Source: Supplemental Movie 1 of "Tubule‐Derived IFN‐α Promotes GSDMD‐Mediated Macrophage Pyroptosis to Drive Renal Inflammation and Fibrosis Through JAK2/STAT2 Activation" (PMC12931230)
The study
The authors use mouse kidney injury models, patient biopsies and cultured cells to study how tubular epithelial cells and macrophages interact in chronic kidney disease, including macrophage death.

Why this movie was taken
It compares live mouse bone marrow-derived macrophages in two conditions, side by side. Left (CTL_CM+Ngr): medium conditioned by control mouse proximal tubular cells (TKPTS), plus nigericin. Right (HRL_CM+Ngr): medium from TKPTS cells injured by 24 h of hypoxia with LPS, then 12 h of recovery, plus nigericin. In the paper's protocol, conditioned medium is given for 6 h, then nigericin (10 µM), which causes potassium efflux. Blue: Hoechst, nuclei. Red: PI, a dye that enters cells whose membrane has become permeable. Grey: DIC, cell shape. Zeiss fluorescence microscope, 40x objective; the title card says one hour of filming. Frame interval, time since nigericin and scale bar length are not given. The movie opens with a text card.

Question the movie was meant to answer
Do cell shape and PI staining change over the hour, and do the two conditions differ?

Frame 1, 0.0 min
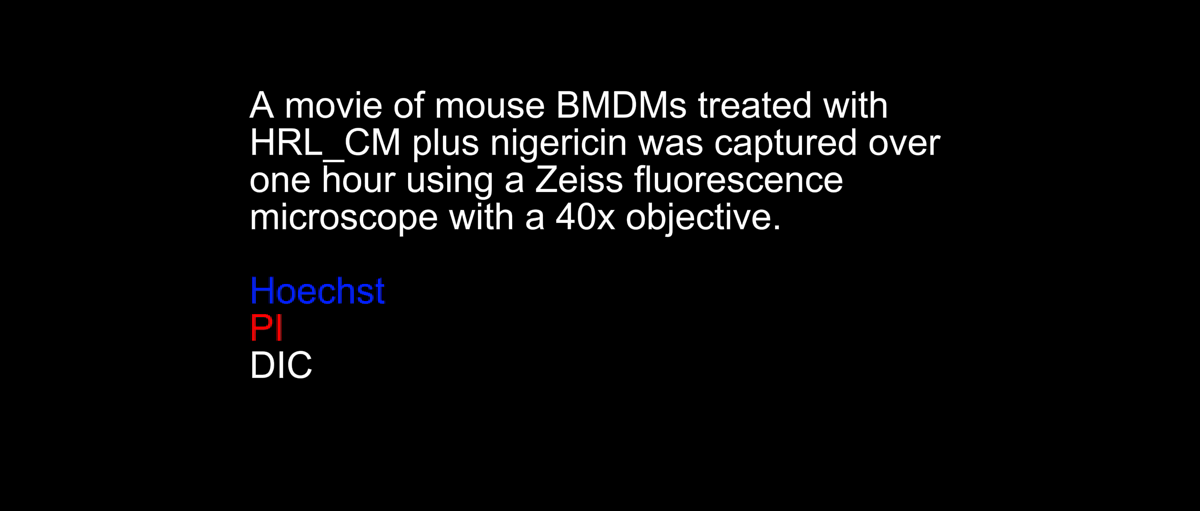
The system is bone marrow-derived macrophages that have spent hours in medium from kidney tubular cells, either healthy or injured by hypoxia plus LPS, and then receive nigericin. In macrophages generally, death through the NLRP3 inflammasome needs two steps. Priming signals acting through receptors such as TLR4 raise NLRP3 and pro-IL-1β. A second trigger, here the potassium efflux that nigericin drives, then assembles NLRP3 with ASC and caspase-1. Caspase-1 cleaves gasdermin D, whose pores let ions and water in, so the cell swells, and NINJ1 can later rupture the membrane.

Because both groups get nigericin, the comparison asks whether factors from injured tubules prime macrophages to die. Those factors could be danger signals or cytokines, but carried-over LPS could also prime. Hoechst marks every nucleus, whereas PI reaches nucleic acids only through a permeable membrane. PI entry with swelling would therefore fit pyroptosis, but would not prove it: necroptosis, secondary necrosis or direct nigericin toxicity also admit PI.

The macrophages' present state is unknown, since this frame is only the title card, naming HRL_CM plus nigericin and the three channels. The first cell images must set the baseline, including any cells already PI-positive.

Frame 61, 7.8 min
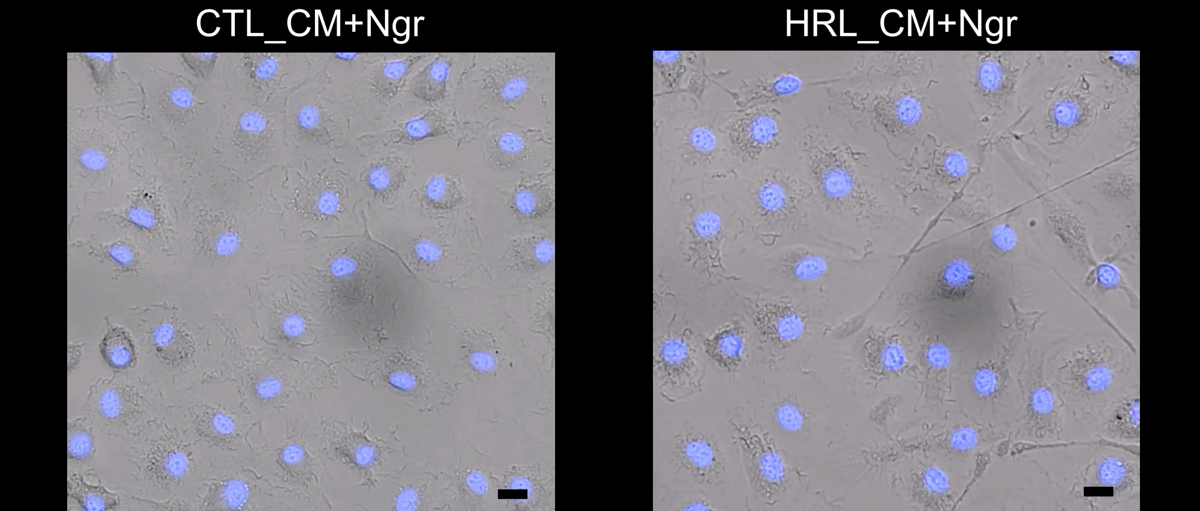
Macrophages in both media still keep their plasma membranes closed to PI: nuclei carry Hoechst, and none is clearly PI-positive. If gasdermin D pores have begun to form, they do not yet admit enough PI to show. The cells are still flat and anchored, with granular, organelle-rich cytoplasm around the nucleus and thin, ruffled margins. No ballooned cells or condensed, fragmented nuclei stand out, so neither lysis nor late apoptosis is evident.

This sets the baseline: few or no cells were already dead from conditioned medium alone, so later PI entry would be new permeabilization. Potassium efflux may already be under way, but these channels cannot report it.

The groups are not identical. Many HRL_CM nuclei look rounder and somewhat larger, and several cells there have long, thin processes. This could reflect activation by injured-tubule factors or early ionic swelling, but also ordinary variation between fields; without an earlier cell image, neither can be called a change.

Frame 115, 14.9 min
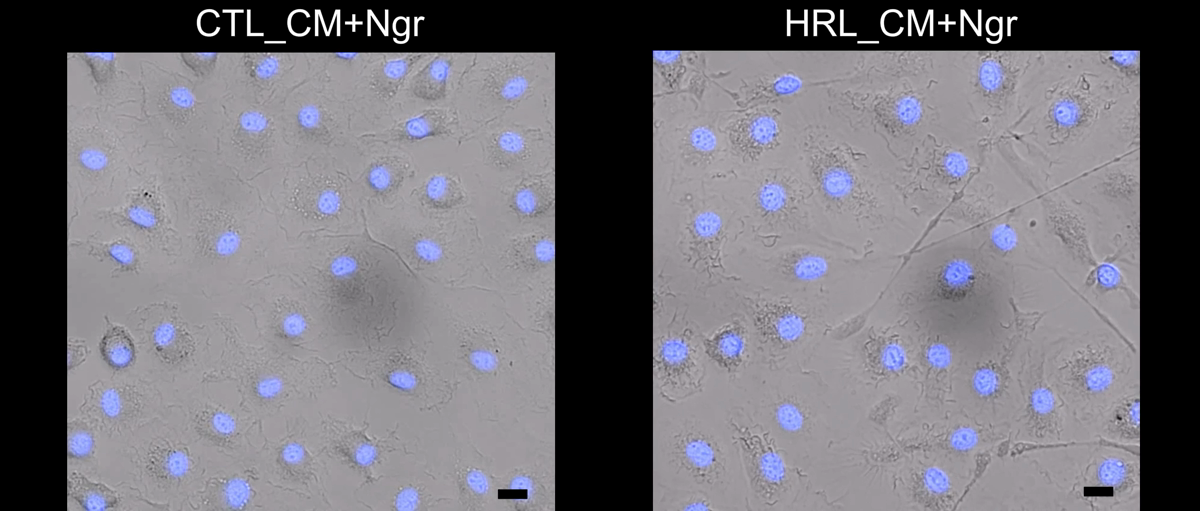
Macrophages in both media remain intact, with no PI entry, ballooning or detachment in either group. They differ in motility, however. The thin margins of CTL_CM cells keep remodelling, with fine surface folds shifting, shortening and fading over these minutes. The folds, ragged margins and long processes of HRL_CM cells stay almost exactly in place. Conditioning may have stilled these cells, or nigericin may affect them sooner, but one field per group cannot decide. The compact, granular CTL_CM cell was already rounded at the start of the interval and does not progress, so it is not a new response to nigericin.

The HRL_CM nuclei stay rounder, with an area change of only about 1%. That weakens the idea that active ionic swelling explains their shape and favours a difference that was already there, from conditioning or from the choice of field.

This quiet period would fit a lag in which potassium loss and any inflammasome assembly or gasdermin D cleavage precede detectable permeability. It would equally fit cells in which that pathway has not been engaged, since none of those steps is labelled. So far, injured-tubule medium has produced no visible difference in membrane integrity.

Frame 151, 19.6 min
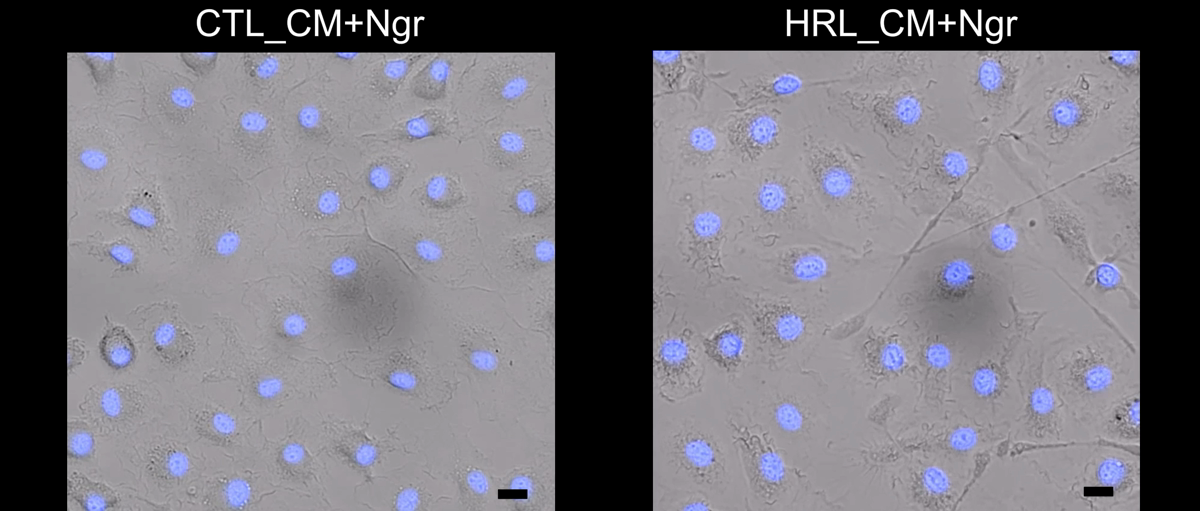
One macrophage in injured-tubule medium begins to change shape while its membrane still excludes PI. The cell above and beside the shaded centre had a plain outline at 14.9 min. By about 17 min it gains a thin, clear rim along one side of its nucleus, and by 19.6 min the rim is a small smooth crescent. A neighbour with an oval nucleus, nearer the upper left, may be lifting in the same way. This is probably the start of local swelling, with membrane rising from the cortex as water enters, but at this size a moving edge could look similar.

The other HRL_CM cells keep their granular perinuclear cytoplasm, ragged margins and long processes, and their folds barely move. Hoechst-stained chromatin stays evenly spread with the same speckling, so there is no sign of apoptotic condensation. CTL_CM cells show no crescent, and their thin folds still shift a little, as macrophage margins normally do. Nigericin is present in both groups, so it alone does not explain the greater stillness of HRL_CM cells. No nucleus in either group takes up PI, so any effect of injured-tubule medium on dye permeability has yet to appear.

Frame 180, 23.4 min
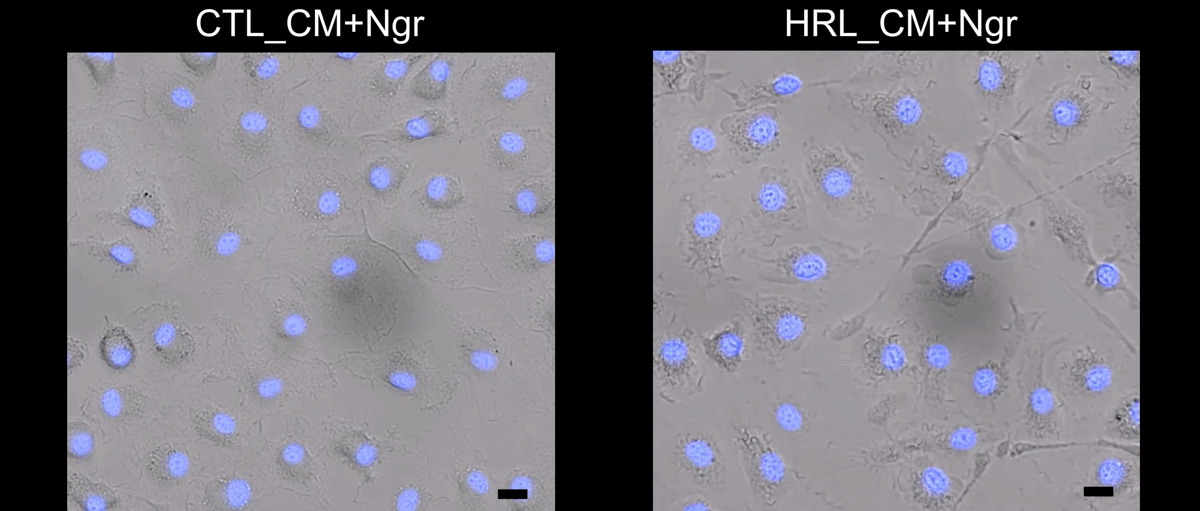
Swelling now spreads among macrophages in injured-tubule medium while they still exclude PI. The crescent of the cell above and beside the shaded centre has widened into a bulge. By the end of the interval, about five more HRL_CM cells carry smooth, clear, rounded bulges beside granular cytoplasm, including the cell in the shaded centre, two at the upper left and one near the lower edge. Their nuclei keep their place and speckled chromatin, so this is not apoptotic shrinkage. CTL_CM cells show no comparable bulging.

Water entry, with membrane lifting away from a weakened cortex, probably makes these bulges. Early gasdermin D pores could do this: in mouse macrophages with other inflammasome triggers, volume rises for about 13 min before a membrane-impermeant dye enters [PMC6294780]. Nigericin's own ionic disturbance could contribute, but its presence in both groups makes conditioning a likely factor. The spread looks abrupt, though video compression may have hidden fainter outlines earlier. The groups now diverge clearly in shape, but not yet in PI permeability.

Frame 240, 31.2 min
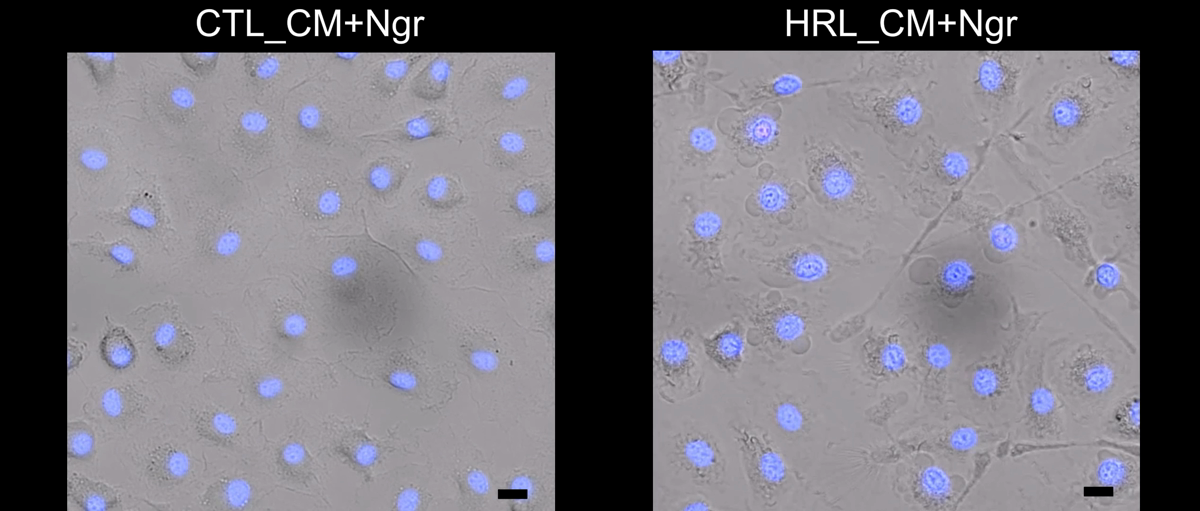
Injured-tubule medium now separates the two groups by membrane integrity as well as shape, as the first HRL_CM macrophage lets in PI. In that cell, near the upper left of its group, clear bulges grew for about eight minutes before PI appeared as small spots inside a still-round nucleus. The spots do not match the Hoechst-poor gaps, so nothing marks them as nucleoli.

Ballooning has meanwhile spread to more HRL_CM cells, and most bulges enlarge gradually while the granular cytoplasm and nucleus stay anchored. The nuclei also enlarge, by about 6% in area since the first cell image, whereas CTL_CM nuclei do not. Swelling before dye entry fits gasdermin D pores that first upset ion and water balance, with PI entering as pores accumulate or the membrane ruptures. Other lytic deaths could give the same order.

Time spent swollen does not alone set PI entry: the cell above and beside the shaded centre swelled earliest yet still excludes PI, so cells probably differ in pore number or repair. CTL_CM macrophages remain flat and PI-negative, so nigericin alone has not sufficed so far.

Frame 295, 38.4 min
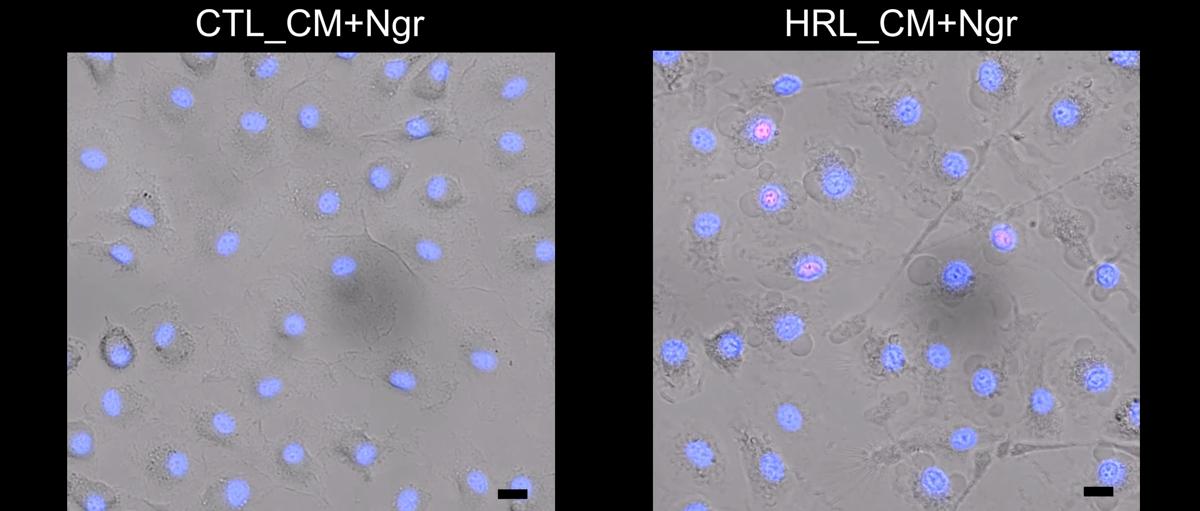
Macrophages conditioned by injured tubules are now losing their membrane barrier one after another, with PI-positive nuclei rising from one to four. The cell above and beside the shaded centre, the first to swell, shows faint PI by about 32.5 min, some 15 minutes after its first crescent. The oval-nucleus cell near the upper-left group shows PI at about the same time, and a neighbour of the first positive cell follows by about 35 min. In each, small spots strengthen over minutes within a nucleus that neither shrinks nor fragments. This gradual filling fits progressive permeabilization, perhaps by accumulating gasdermin D pores, better than sudden rupture, though slow PI binding could contribute.

The staggered onsets suggest that each cell crosses its own threshold, set perhaps by inflammasome activity or membrane repair. Ballooning also spreads, with new clear bulges around PI-negative cells. The large-bulged cell in the shaded centre still excludes PI, while the oval-nucleus cell became positive with only modest bulges. Swelling therefore precedes dye entry, but its size does not predict it. HRL_CM nuclei are now about 8% larger in area than at the start, as if the nucleus swells with the cell.

CTL_CM macrophages remain flat and PI-negative, strengthening the case for conditioning-dependent lytic death, although its molecular route remains unshown.

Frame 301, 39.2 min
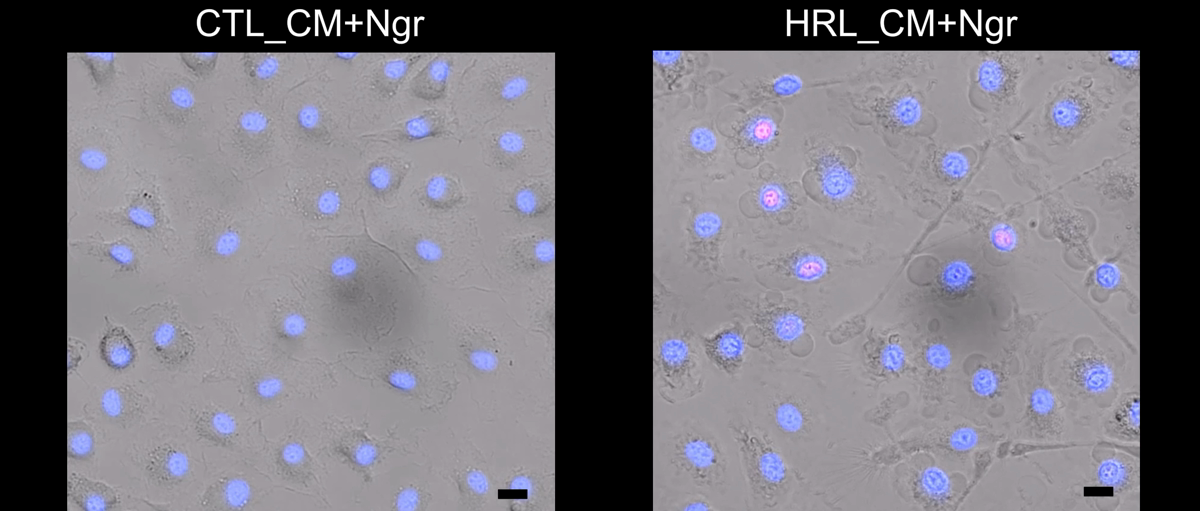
A fifth macrophage in injured-tubule medium now begins to lose its membrane barrier. Just below one of the already positive cells, a cell that carried a clear, rounded bulge while still excluding PI shows its first faint nuclear spots at about 39.1 min, and they persist. This repeats the order of swelling first and dye entry second. The nucleus stays round and in place.

The bulges of this cell and of the earlier positive cells keep smooth outlines after PI enters, so permeability does not require visible collapse of the swollen membrane. Gasdermin D pores would fit, because in other studies they are wide enough to pass a dye as small as PI before the membrane ruptures, but small tears would look the same here.

Most positive cells lie near one another, yet a large ballooned neighbour among them still excludes PI, so any spread of damage between cells is only a guess. CTL_CM macrophages remain flat and PI-negative.

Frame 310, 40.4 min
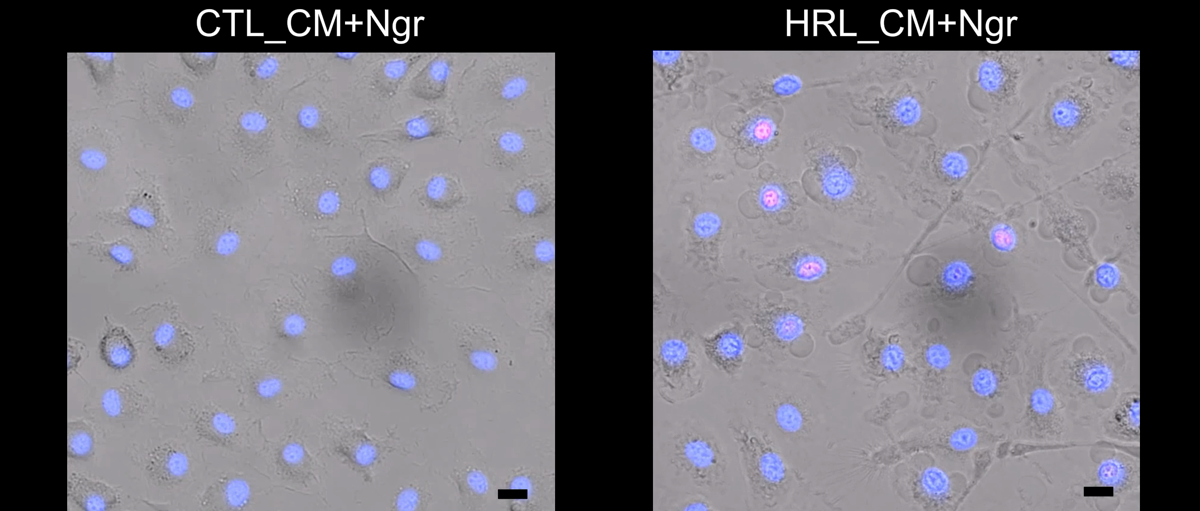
A sixth macrophage in injured-tubule medium now begins to admit PI. Spots appear inside the round, Hoechst-stained nucleus of the cell beside the scale bar, which still excluded the dye at about 40.0 min. The large-bulged cell in the shaded centre may show a first trace at the same moment. Both onsets rest on the latest frame alone, so later frames must confirm that they persist. The sixth cell lies far from the upper-left group of positive cells, which weakens the guess that damage spreads between neighbours. It better fits each conditioned macrophage reaching its own threshold, although a released soluble factor could still act at a distance. This cell already carries a smooth, rounded bulge next to its nucleus, present since about 31 min, so it repeats the order of swelling first and dye entry second, here after about nine minutes.

The five earlier positive cells keep their PI and their nuclear shape, and the fifth remains faint, consistent with slow, limited dye entry. CTL_CM macrophages stay flat and PI-negative. Even their compact, granular cell still excludes PI, so its rounding has not meant membrane failure.

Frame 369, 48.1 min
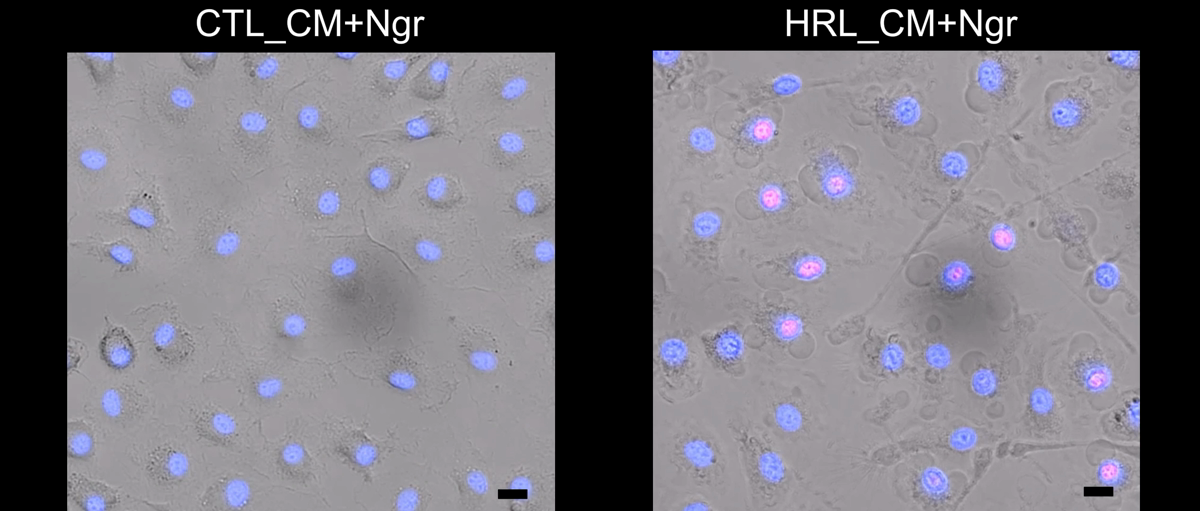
Membrane failure keeps spreading among macrophages in injured-tubule medium, with PI-positive nuclei rising from six to ten of 32. The large-bulged cell in the shaded centre, faintly suspect at 40.4 min, clearly admits PI by about 42.4 min. The large ballooned cell in the upper-left group and one near the right edge follow by about 43.5 min, and a cell near the lower edge by about 47 min. The shaded-centre cell had been swollen for nearly twenty minutes, and the lower-edge cell for more than twenty, so they were delayed rather than spared. Swelling and dye-permeable damage can therefore be well separated in time, perhaps because membrane repair or few pores hold back PI.

The sixth cell's PI persists and strengthens, confirming its onset, and its bulge goes on enlarging. The fifth's PI fills gradually over minutes. Bulges stay smooth and nuclei stay unfragmented and anchored, so these permeable cells have not visibly collapsed, as gasdermin D pores before full rupture would predict, though other lytic routes remain possible.

Several ballooned HRL_CM neighbours still exclude PI. CTL_CM macrophages remain flat and PI-negative, so the groups diverge further.

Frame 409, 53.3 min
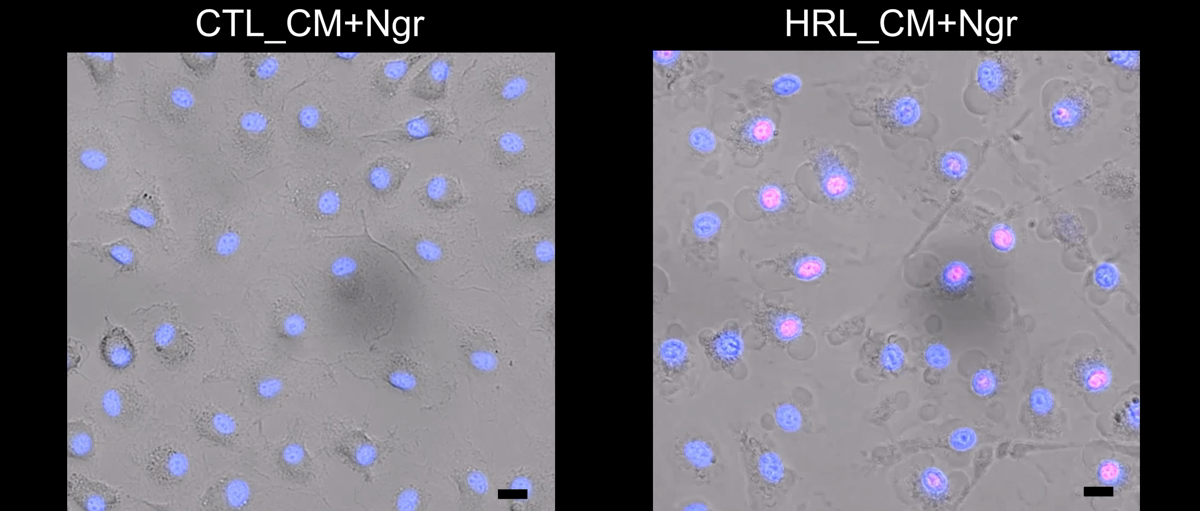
Membrane failure continues to recruit macrophages in injured-tubule medium: four more nuclei admit PI, making fourteen of 32, and another cell cut by the right edge shows a trace. A cell at the upper-left corner shows spots by about 48.2 min and one below and beside the shaded centre by about 50.2 min. One at the upper right and the cell above the shaded centre follow by about 51.4 min. The last of these remains weaker, and the right-edge trace needs confirmation.

These onsets are scattered across the field, which favours cell-by-cell thresholds over damage passing between neighbours, although a shared soluble signal remains possible. The numbers are too small to tell whether the rate has truly risen.

Earlier positive cells keep rounded bulges and anchored, unfragmented nuclei, so dye-permeable membranes can keep their swollen shape for many minutes. HRL_CM nuclei now average about 10% more area than at the start, whereas CTL_CM nuclei are slightly smaller, so nuclear swelling accompanies the change in the cells. At least two ballooned cells near the top still lack clear PI. CTL_CM macrophages remain flat and PI-negative, so nigericin still needs the injured-tubule conditioning to permeabilize cells within this period.

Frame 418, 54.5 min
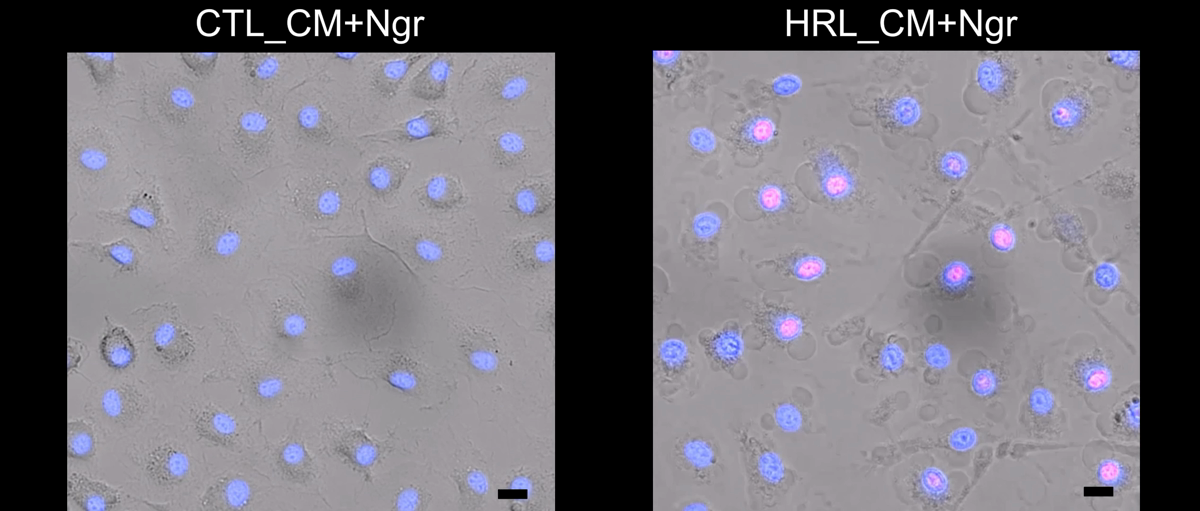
Macrophages in injured-tubule medium hold their state over this short interval, with no new nucleus clearly admitting PI. The weak nuclear spots in the cell above the shaded centre persist through to the latest frame, so its membrane failure is confirmed and the count stands at about fourteen of roughly thirty. Its signal has barely strengthened in about a minute, consistent with the slow, limited dye entry seen at earlier onsets.

A pause this brief does not show that recruitment has stopped, since onsets have come in irregular steps. The ballooned cells near the top that still exclude PI keep their bulges, so they remain swollen but sealed to the dye. Already permeable cells keep rounded bulges and unfragmented nuclei, with no visible collapse.

CTL_CM macrophages remain spread, with fine margins and PI-negative nuclei. Nigericin has therefore still not visibly permeabilized them, although potassium loss itself is not measured here.

